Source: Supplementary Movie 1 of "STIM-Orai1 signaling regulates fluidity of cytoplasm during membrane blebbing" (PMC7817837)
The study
The authors film human colorectal carcinoma DLD1 cells, whose plasma membrane forms blebs (rounded protrusions that expand and then retract), and ask whether and how the physical state of the cytoplasm is controlled during this cycle.

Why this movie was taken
Fluorescent quantum dots were put into the cytoplasm by electroporation and tracked as probes of its fluidity. The cells, with no drug treatment mentioned, express Lifeact-RFP, a filamentous actin marker; the grey-white signal is presumably this marker. Coloured dots and lines are computed particle tracks, coloured by speed: red above 3.3 µm/s, yellow 1.6 to 3.3 µm/s, blue below 1.6 µm/s. Spinning-disk confocal, single panel. The movie legend says one frame every 200 ms, whereas the methods give 20 ms for quantum dot imaging. The printed counter runs from 00 to 43 without a unit, probably seconds. Scale bar 2 µm.

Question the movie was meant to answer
How do particles move in the cytoplasm of a bleb, and does their motion differ between expansion and retraction?

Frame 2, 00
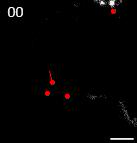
A DLD1 cell makes a bleb when its contractile actomyosin cortex puts the cytoplasm under pressure and the plasma membrane tears away from the cortex, or the cortex itself breaks. In other blebbing cells, cytosol then pushes out a membrane that initially has little F-actin beneath it; later a new cortex assembles under that membrane, and myosin II is thought to contract it and pull the bleb back (PMC4632591). The cytoplasm may not be a passive filling in this cycle: its mesh of filaments, organelles and macromolecules, and its water content, set how easily particles move. The electroporated quantum dots probe this fluidity, while Lifeact marks the state of the cortex.

At this moment the cytoplasm lets particles move quickly: all four tracked dots are in the fastest class, above 3.3 µm/s, and one has just jumped about 1.1 µm between two frames. Its trail is that single step, so its straightness cannot reveal a direction of flow. Three dots lie in a region with almost no F-actin signal, with only faint, fragmenting actin segments to one side and brighter clumps beside the fourth. No continuous actin rim encloses the three, which would fit an expanding bleb that has not yet rebuilt its cortex. One frame cannot show expansion, though, nor tell directed flow from rapid diffusion, and the absolute speeds depend on the uncertain frame interval.

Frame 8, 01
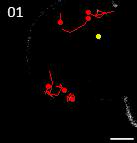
The bleb cytoplasm is fluid enough for the quantum dots to cross it, but they share no direction, so random motion explains their paths better than bulk flow. The dot that made the long first step has since turned and doubled back, and one near the brighter clumps also reverses. Another travels more than 2 µm along a curved path, while its slower-class neighbour barely shifts and a fast one coils within less than 1 µm. Large organelles, residual filaments or the nearby membrane could confine those two.

The bleb region is probably still widening. On the opposite side, the brighter cortex brightens further and its upper end swings about 0.4 µm away from the dots as the broken segment beside it fades. Meanwhile F-actin appears along the bleb margin: a faint, patchy Lifeact arc emerges on the other side. Its upper part may first shift a few tenths of a micrometre outward, and then it holds. This probably marks early cortex assembly under a membrane whose expansion is slowing here, though a focus change could also reveal it. Step lengths and the counter fit frames about 200 ms apart, making the speed classes plausible.

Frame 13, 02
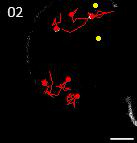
The bleb cytoplasm stays fluid over this second, and the quantum dots still move without a shared direction, which argues further against a sustained current through the bleb. The dot that had followed the long curved path steps back by about 1 µm, then turns twice more, while the dots farther inside zigzag and keep recrossing their own trails. The tightly coiling dot now makes excursions beyond its old loop, so my suggestion that it was confined weakens: it probably sits in a loose, leaky pocket, or simply diffuses. Another fast-class dot almost stalls near the top of the bleb, so the class may describe a whole track rather than its momentary speed. Slow tracks beside fast ones suggest local differences in crowding or binding.

The Lifeact arc remains faint, patchy and in place, so this side of the margin is no longer advancing, and the new cortex has neither clearly thickened nor begun to pull inward. The cortex on the opposite side keeps receding, by another 0.2–0.3 µm at its upper end, so any widening now happens on that side.

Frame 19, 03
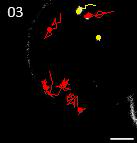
The bleb cytoplasm stays fluid, and one apparent pocket proves escapable. The coiling quantum dot leaves its old loop and travels over 1 µm toward the bottom of the bleb before turning sideways and back, so a rigid cage is now unlikely. A dot nearer the margin runs about 1.3 µm toward the Lifeact arc and then partly returns, while an intermediate-class dot just picked up near the top of the bleb covers about 1.5 µm. These different headings and reversals again favour diffusion over a lasting current. Two lower dots keep recrossing small territories, and the other intermediate-class dot barely shifts. It is probably transiently bound or lodged in a crowded spot, and its class must reflect more than its present speed. The dot with the long curved path is no longer tracked, probably because it left the focal plane.

The F-actin arc is still thin and patchy, with no displacement beyond its flicker, while the cortex on the opposite side recedes about 0.2 µm more. The arc side appears to be near a pause, with no sign yet of retraction.

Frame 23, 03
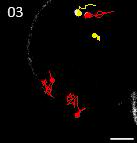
The bleb is now building a more continuous F-actin cortex. Over four successive frames the Lifeact arc fills its gaps and lengthens along the margin without moving inward. This steady gain in place supports actin assembly under a nearly stationary membrane more than flicker does, although a slow focus drift remains possible. Myosin II would need such a connected cortex to pull the bleb back, but retraction has not visibly begun.

The cytoplasm remains fluid, and the dots still share no heading: one low in the bleb jumps back and forth by roughly 0.7 µm, then turns away from its old path. The dot that escaped its loop shifts about 0.5 µm and then nearly stops, while the previously stalled dot creeps about 0.4 µm, so it is not firmly anchored. Both upper dots make only small moves. These pauses could hint at thickening cytoplasm, but the tracks are too few and brief to show it. Two tracks end, probably because the dots left focus.

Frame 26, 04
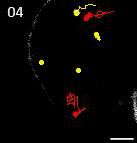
The bleb cytoplasm still varies in fluidity from place to place. Near the margin, one quantum dot steps about 1 µm back toward the bottom of the bleb, turns sharply sideways and moves inward by about as much, then drops out of tracking, probably by leaving focus. Meanwhile, both upper dots and the lowest one move only a few tenths of a micrometre, and the dot below the upper pair jumps about 0.5 µm and mostly returns. This weakens my hint that the whole cytoplasm is thickening; local crowding or transient binding fits better. Two dots newly picked up are too brief to judge.

The Lifeact arc can now be followed about 2 µm farther along the lower margin, although the vanished track had hidden part of this stretch, so new assembly is uncertain. The tangled track ran right along this margin, so the membrane and its young cortex probably bounded that dot on one side. The arc has not moved inward beyond its flicker, so retraction is still not evident.

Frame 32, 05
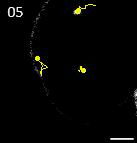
The bleb appears to be extending its new cortex around its lower side and may be at the turn from pause to retraction. A faint Lifeact line now follows the margin past the earlier end of the arc and under the deepest part of the bleb. Some of this stretch had lain under the lower track, but part had been clear of it, so at least some assembly is likely. The side of the arc shifts about 0.1–0.2 µm inward across successive frames. That could be the first myosin-driven pull, but focus drift could also cause it.

The cytoplasm is still locally mobile, with no inward stream. The quantum dot beside the arc moves away, returns, then runs down and back along about 1.5 µm of margin. The lowest dot twice approaches the margin and turns back before its track ends, supporting the membrane and young cortex as a boundary. Of the upper dots, the last fast-class one breaks from its small territory with a jump of about 0.8 µm and is then lost, while its neighbour and the central dot move only a few tenths of a micrometre, so mobility remains uneven.

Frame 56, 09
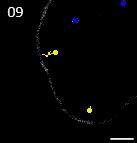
The side of the bleb now appears to be retracting, so the inward shift I hedged on earlier was probably real. Over about 4 s the side of the F-actin cortex moves inward by about 0.5–0.7 µm, faster at first and then more slowly, far beyond its flicker and with little movement at the bottom. Such an uneven pull fits myosin II contracting the new cortex, though myosin is not labelled. Lifeact meanwhile brightens into a nearly continuous line around the lower margin, and a faint stretch appears on the opposite side. The bright old cortex there, which has been receding since the start, fades and slides out of view, so its loss need not mean disassembly.

The cytoplasm may be becoming less fluid. No fast-class quantum dots remain, the first slow-class dots shift only 0.1–0.25 µm, and a central dot stays within roughly half a micrometre until its track ends. Crowding as volume falls could cause this, but tracks are few. Two dots near the side margin move about 1 µm inward, yet the central dot does not follow, so uniform inward flow is unlikely.

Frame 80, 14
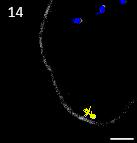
The bleb is strengthening its new cortex, and the cytoplasm beneath it now holds quantum dots more tightly. Lifeact brightens and thickens along the side and especially the lower margin, fitting continued actin assembly. The side cortex creeps another 0.2–0.4 µm inward over about 4 s, more slowly than before, and the near part of the bottom follows by about 0.3 µm. The faint opposite wall does the reverse: it moves outward by about 0.2–0.4 µm. Myosin II pulling on a stiffening cortex on one side while the other still yields to pressure would look like this, but so would a sideways shift of the whole bleb. Either way, the bleb is changing place or shape rather than clearly shrinking.

Three slow-class dots in the upper bleb move only a few tenths of a micrometre, where earlier dots crossed microns in a second. Crowding or a denser filament mesh could explain this, though slow dots also stay in focus longer. The cytoplasm is not solid: the lower dot wanders over about 1 µm beside the cortex. The side dot reverses its inward run before tracking ends, further weakening any case for inward flow.

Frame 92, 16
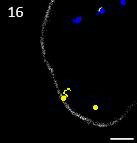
The bleb keeps closing its new cortex, but over these roughly 2 s it looks shifted sideways more than shrunken. The side cortex moves about 0.15 µm inward, while the opposite wall moves outward by a similar or slightly larger distance and the bottom does not rise. This strengthens the alternative to true shrinkage that I raised last time; uneven cortical tension or slight cell movement could cause it. Lifeact now joins the bottom to the opposite wall in a nearly continuous line, consistent with further actin assembly there.

Mobility stays uneven. A newly tracked intermediate-class quantum dot crosses about 0.7 µm to the side cortex in under a second, then moves along it without crossing, again suggesting that membrane and cortex form a boundary. The lower dot leaves its tangled path by roughly 0.7 µm; the trail-less dot at the same place is probably that particle retracked. The three upper slow-class dots barely shift, one stepping perhaps 0.3 µm and returning, as expected for elastic or crowded surroundings.

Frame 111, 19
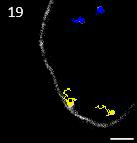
The bleb now holds its outline under a nearly continuous F-actin cortex. The side wall, bottom and opposite wall show no shift beyond flicker over about 3 s, so both the inward creep and the sideways drift have paused. A cortex can assemble without visibly shortening if myosin tension is balanced by pressure and elastic resistance, though neither force is measured here. The retraction I read at clock 09 was therefore at most a brief, partial pull.

The cytoplasm stays unevenly mobile. Beside the lower cortex, one quantum dot moves about 1 µm inward and returns, so it is not anchored to the actin. The other covers about 1.4 µm toward the opposite wall, mostly within the first 2 s, then lingers within a few tenths of a micrometre. The two remaining upper slow-class dots still jiggle in place, the larger excursion being about 0.4 µm. Persistent local crowding or binding explains this contrast better than a uniformly stiffened cytoplasm.

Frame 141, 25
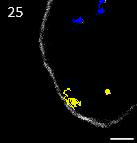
The bleb remains in a stall: it reinforces its F-actin cortex without visibly retracting. Over about 6 s the side wall and bottom hold position to within roughly 0.1–0.15 µm, while the opposite wall may slip about 0.2 µm outward, and Lifeact becomes slightly denser along the lower margin and opposite wall. Myosin tension has therefore not overcome pressure and cortical stiffness, if it is being built up at all.

The cytoplasm beside this cortex looks loosely confining. One intermediate-class quantum dot moves almost 1 µm inward by clock 22, then turns back, retracing a territory only about 1–1.5 µm across. A freely diffusing particle at this speed would probably have wandered farther, so a leaky mesh or crowded pocket is likely. One upper slow-class track extends about 0.7 µm toward the bleb base, mostly by clock 22, so that dot is not permanently trapped; its neighbour barely shifts. The dot near the bottom is lost, and the one later picked up deeper inside may be the same particle or another.

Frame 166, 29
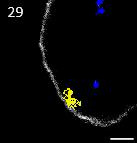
The bleb remains stalled under an F-actin cortex that is still being reinforced: the side wall, bottom and opposite wall hold position over about 4 s, while Lifeact rises by roughly 10–40% along most of the outline. Either actin is still assembling there or the cortex is coming into better focus. Any myosin tension is being balanced, or is too weak to shorten the cortex.

The cytoplasm now shows its unevenness probably within a single particle's path. The quantum dot deeper inside drifts about 0.9 µm toward the side cortex by clock 27 and loses its track. A faint untracked spot then appears a few tenths of a micrometre away, where a slow-class dot is next picked up and barely shifts. If this is one particle, it passed from looser to tighter surroundings, or briefly bound something, and its class changed with the new track.

The dot beside the cortex lingers in its tangle until clock 28, then moves about 0.8 µm along the margin, back into its earliest loop. This return, without spreading farther, strengthens the leaky-pocket reading. One upper slow-class dot is lost, probably from focus, while its neighbour remains nearly fixed.

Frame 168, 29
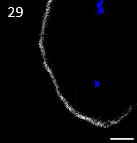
The bleb stays stalled over these roughly 0.4 s, with its F-actin cortex neither moving nor changing beyond flicker. The quantum dot beside the cortex shifts only about 0.1 µm before its track ends, so it was not escaping across the bleb. It probably left the focal plane, or entered a dark state, as quantum dots often blink. Its whole history therefore remains a territory of about 1–1.5 µm, consistent with a leaky pocket, though not proof of one.

With the track gone, Lifeact forms an unbroken line along the margin it covered. This stretch of cortex was probably there already rather than newly assembled. The tangle reached its inner edge but did not cross it, which supports membrane and cortex as one wall of the pocket.

The deeper slow-class dot moves about 0.1 µm and largely returns, as expected in tight surroundings or while bound. The upper dot shifts by only 0.2–0.3 µm. With only slow-class tracks left, the mobility of the bleb as a whole cannot be judged here.

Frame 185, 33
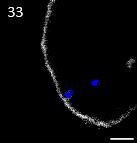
The bleb cortex is on the move again after the stall, but this looks like another lateral shift rather than clear shrinkage. Over about 3 s the upper side wall moves roughly 0.2 µm inward, while the bottom holds and the opposite wall stays put or slips about 0.1 µm outward. Uneven cortical tension or slight cell movement could produce this.

The cytoplasm near the lower side cortex still restrains particles. A faint spot there becomes a newly tracked slow-class quantum dot, which moves about 0.9 µm to the cortex by clock 32, then backs off about half a micrometre and lingers beside it without crossing. It may be the particle lost earlier, or another, now slowed by crowding or weak binding; its return shows it is not fixed to the actin. The deeper dot shifts only about 0.2 µm; the upper one leaves tracking.

Deep inside the bleb, a grey-white clump brightens over about 2 s and barely moves. If it is Lifeact, F-actin is assembling there or drifting into focus, though an untracked dot cannot be excluded.

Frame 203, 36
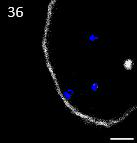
The bleb cytoplasm now holds every tracked particle closely. All three quantum dots are in the slowest class: the one beside the lower cortex stays within about half a micrometre without crossing the actin line, the deeper one creeps roughly 0.4 µm toward the bottom, and one newly tracked near the top stays within about 0.3 µm over some 2 s. Crowding, a denser mesh or binding could explain this after the micron-scale excursions early on, though three dots, which may be retracked ones, are a small sample.

The F-actin cortex is unbroken but nearly stalled again: the side wall creeps at most about 0.1 µm inward, and the bottom and opposite wall hold.

The deep clump brightens mostly within the first second, rounds up to about 0.7 µm and drifts some 0.25 µm toward the side wall. Actin assembly remains possible, but pale flecks beside the tracked deep dot suggest that unlabelled particles also appear in this signal, so a quantum dot cluster or vesicle entering focus is at least as likely.

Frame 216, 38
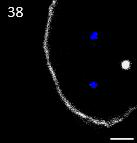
The bleb keeps its cytoplasm restrictive while the upper part of its cortex resumes a slow inward creep. Over about 2 s the upper side wall moves some 0.1–0.15 µm inward, but the lower side, bottom and opposite wall hold. This again fits uneven myosin tension, or a small change in shape, more than a coordinated retraction.

The two remaining slow-class dots end only about 0.2 µm from where they began. The deeper one moves back from the bottom, undoing part of its earlier creep, so that creep was probably confined wandering rather than transport. The dot beside the cortex barely moves until its track ends around clock 37, never crossing the actin line.

The deep clump grows brighter and rounder and drifts steadily about 0.2 µm toward the side wall, opposite to the wall's own motion, so whole-cell or stage drift does not explain both. Its compact shape favours a quantum dot cluster or vesicle coming into focus over actin assembly, though its identity remains unproven.

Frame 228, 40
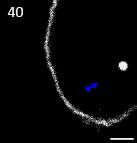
The bleb cytoplasm lets particles creep again, so my clock 38 description of it as restrictive was too broad. Over about 2 s the upper slow-class quantum dot steps toward the bottom, slips partly back, then ends about 0.8 µm from its start. As its track ends, a faint spot appears roughly 0.4 µm farther along, probably the same particle dimming or leaving focus. The lower dot moves about 0.6 µm toward the lower side cortex, mainly in an early and a late step with little progress between.

The deep clump has stopped growing but still drifts about 0.2 µm toward the side wall. All three shifts lean toward the lower margin, away from the bleb base, so they do not resemble cytosol draining out. Slow internal rearrangement or chance wandering could explain them.

The F-actin cortex stays continuous; its upper side creeps at most 0.1 µm inward while the rest holds within flicker, still short of clear retraction.

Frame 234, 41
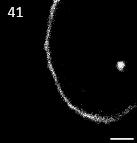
The bottom of the bleb now takes its first clear step inward, after creeping only about 0.3 µm since clock 17. It stays put for roughly the first half of this second or so, then rises about 0.2–0.3 µm toward the bleb base as its pointed tip flattens into a broader curve. The opposite wall, which had earlier slipped outward, moves inward by about 0.2 µm at the same time. The lower side and uppermost side wall shift at most about 0.1 µm inward, and the middle of the side wall holds. Bottom and opposite wall moving in together fit true shortening better than the earlier lateral shifts did, and myosin II pulling on the reinforced cortex could begin retraction this way.

A small focus change is a serious alternative, because the lower Lifeact line blurs, the opposite wall fades and the deep clump dims and shrinks at about the same time. That clump still drifts almost 0.2 µm toward the side wall, and its loss of roundness favours a body leaving focus over actin disassembly.

The last quantum dot track ends at the start, leaving at most a faint untracked spot, so this possible retraction has no accompanying measure of cytoplasmic fluidity.

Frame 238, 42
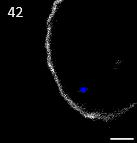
The bleb is probably continuing the shortening that began in the last interval. Over about 0.8 s its bottom rises another 0.2–0.3 µm or so, mainly in the second half, the lower side moves inward by 0.1–0.2 µm, and the adjoining opposite wall by a similar amount, while the middle of the side wall holds. Both flanks of the lower bleb now close in together, so a sideways shift alone cannot explain it. This fits myosin II shortening the cortex unevenly, but the lower Lifeact line is diffuse, so a small focus change could still mimic part of the rise.

The cytoplasm gives one measure of mobility after all: a slow-class quantum dot is tracked where I saw only a faint spot, so it is probably an earlier particle. It moves about 0.25 µm inward and returns, with no net motion following the cortex. Crowding or binding could hold it, but one brief track cannot show that retraction stiffens the cytoplasm.

The deep clump fades to flecks almost in place, while most of the cortex stays clear. That favours a discrete body leaving the focal plane, though rapid actin disassembly is not excluded.

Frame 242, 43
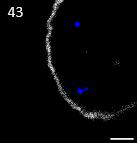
The bleb slows its shortening: over about 0.8 s the bottom and side of the F-actin cortex hold to within roughly 0.1 µm. They keep the place they had reached rather than springing back, as expected if the rise at clock 42 was a real step and not merely flicker, although a lasting focus change could do the same. The cortex remains continuous, though faint along the opposite wall, and myosin tension is barely shortening it at this moment.

The cytoplasm still confines its one followed quantum dot, which jitters within about 0.4 µm, shifts some 0.3 µm toward the side cortex overall and barely moves at the end. A second slow-class dot, near the top, has only just been picked up, so its motion cannot be judged. The deep flecks persist in place, as expected of a body at the edge of focus.

Up to this point, fast-class tracks occur only early, beside sparse F-actin, and slow ones dominate once the cortex closes. This suggests the cytoplasm becomes less fluid as the bleb matures, but tracks are few, slow dots stay in focus longer, and the bleb is still far from fully retracted.

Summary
A bleb forms when pressure pushes out membrane that has left its actin cortex; in other cells a new actomyosin cortex then pulls it back (PMC4632591). At clock 00, quantum dots move fast in a region with fragmenting F-actin and no continuous rim. From clock 01 to 05 a thin Lifeact arc appears on one side and lengthens, while the old cortex on the opposite side recedes about 1.4 µm and dots make micron-scale excursions without a shared heading. By clock 09 fast-class tracks are gone and the side cortex has moved about 0.7 µm inward. Until about clock 17 the opposite wall moves outward by about half a micrometre, so the bleb mostly shifts. It then stalls while its cortex closes and strengthens. Only after clock 40 do bottom and opposite wall move in together, and from clock 43 to 46 the whole visible outline draws in: the bottom by about 1.2 µm, the side by about 0.5–0.9 µm. This is real but unfinished retraction, probably driven by myosin II, which is unlabelled.

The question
Partly. Early dots wander and reverse, which fits diffusion through fluid cytoplasm rather than sustained flow. The median net displacement over about 0.9 s falls from roughly 0.4 µm (clocks 00–05) to 0.1–0.2 µm (after clock 10), and large excursions become rarer. The four dots tracked during the final retraction are all slow-class; they shift a few tenths of a micrometre, one about 0.8 µm inward beside the moving cortex. So motion is freer early and restricted later. However, active expansion is only partly seen, as recession of the opposite cortex; slow dots stay in focus longer; and tracks are few. The counter, if in seconds, gives about 0.18 s per frame, supporting the 200 ms legend. One bleb cannot establish a rule or show the cause.

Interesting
First, mobility falls long before the bleb shrinks. The visible cross-section changes by only a few per cent from about clock 12 to 33, yet dots are already slow; it falls by about half between clocks 40 and 46. Concentration by shrinkage therefore explains the slowing poorly, leaving an actin mesh, organelles or gelation; in the paper's Movie 6, ER membrane fills a similar DLD1 bleb. Confidence is moderate for the order, low for the cause; image ER, actin and dots together, with and without actin inhibitors.

Second, dots beside the lower side cortex stay within roughly 0.5–1.5 µm in several tracks (clocks 16–37), while one nearby dot moves freely toward the opposite wall (16–19). A leaky mesh or weak cortical binding could create local pockets. Confidence is moderate for confinement, low for its cause; compare probes of different sizes and inert coatings.

Third, closing the cortex does not retract the bleb at once: about 20 s of stall follow, then shortening comes in steps, one of about 0.6 µm within 0.4 s near clock 43, with the side cortex kinked. In Movie 6 a bleb also gains its actin rim well before it shrinks. Tension may have to build past pressure, or membrane may have to be removed first, as a model proposes (PMC4632591). The fastest step could include a focus change. Confidence is moderate for the delay, low for its cause; image myosin II, membrane and actin in 3D.

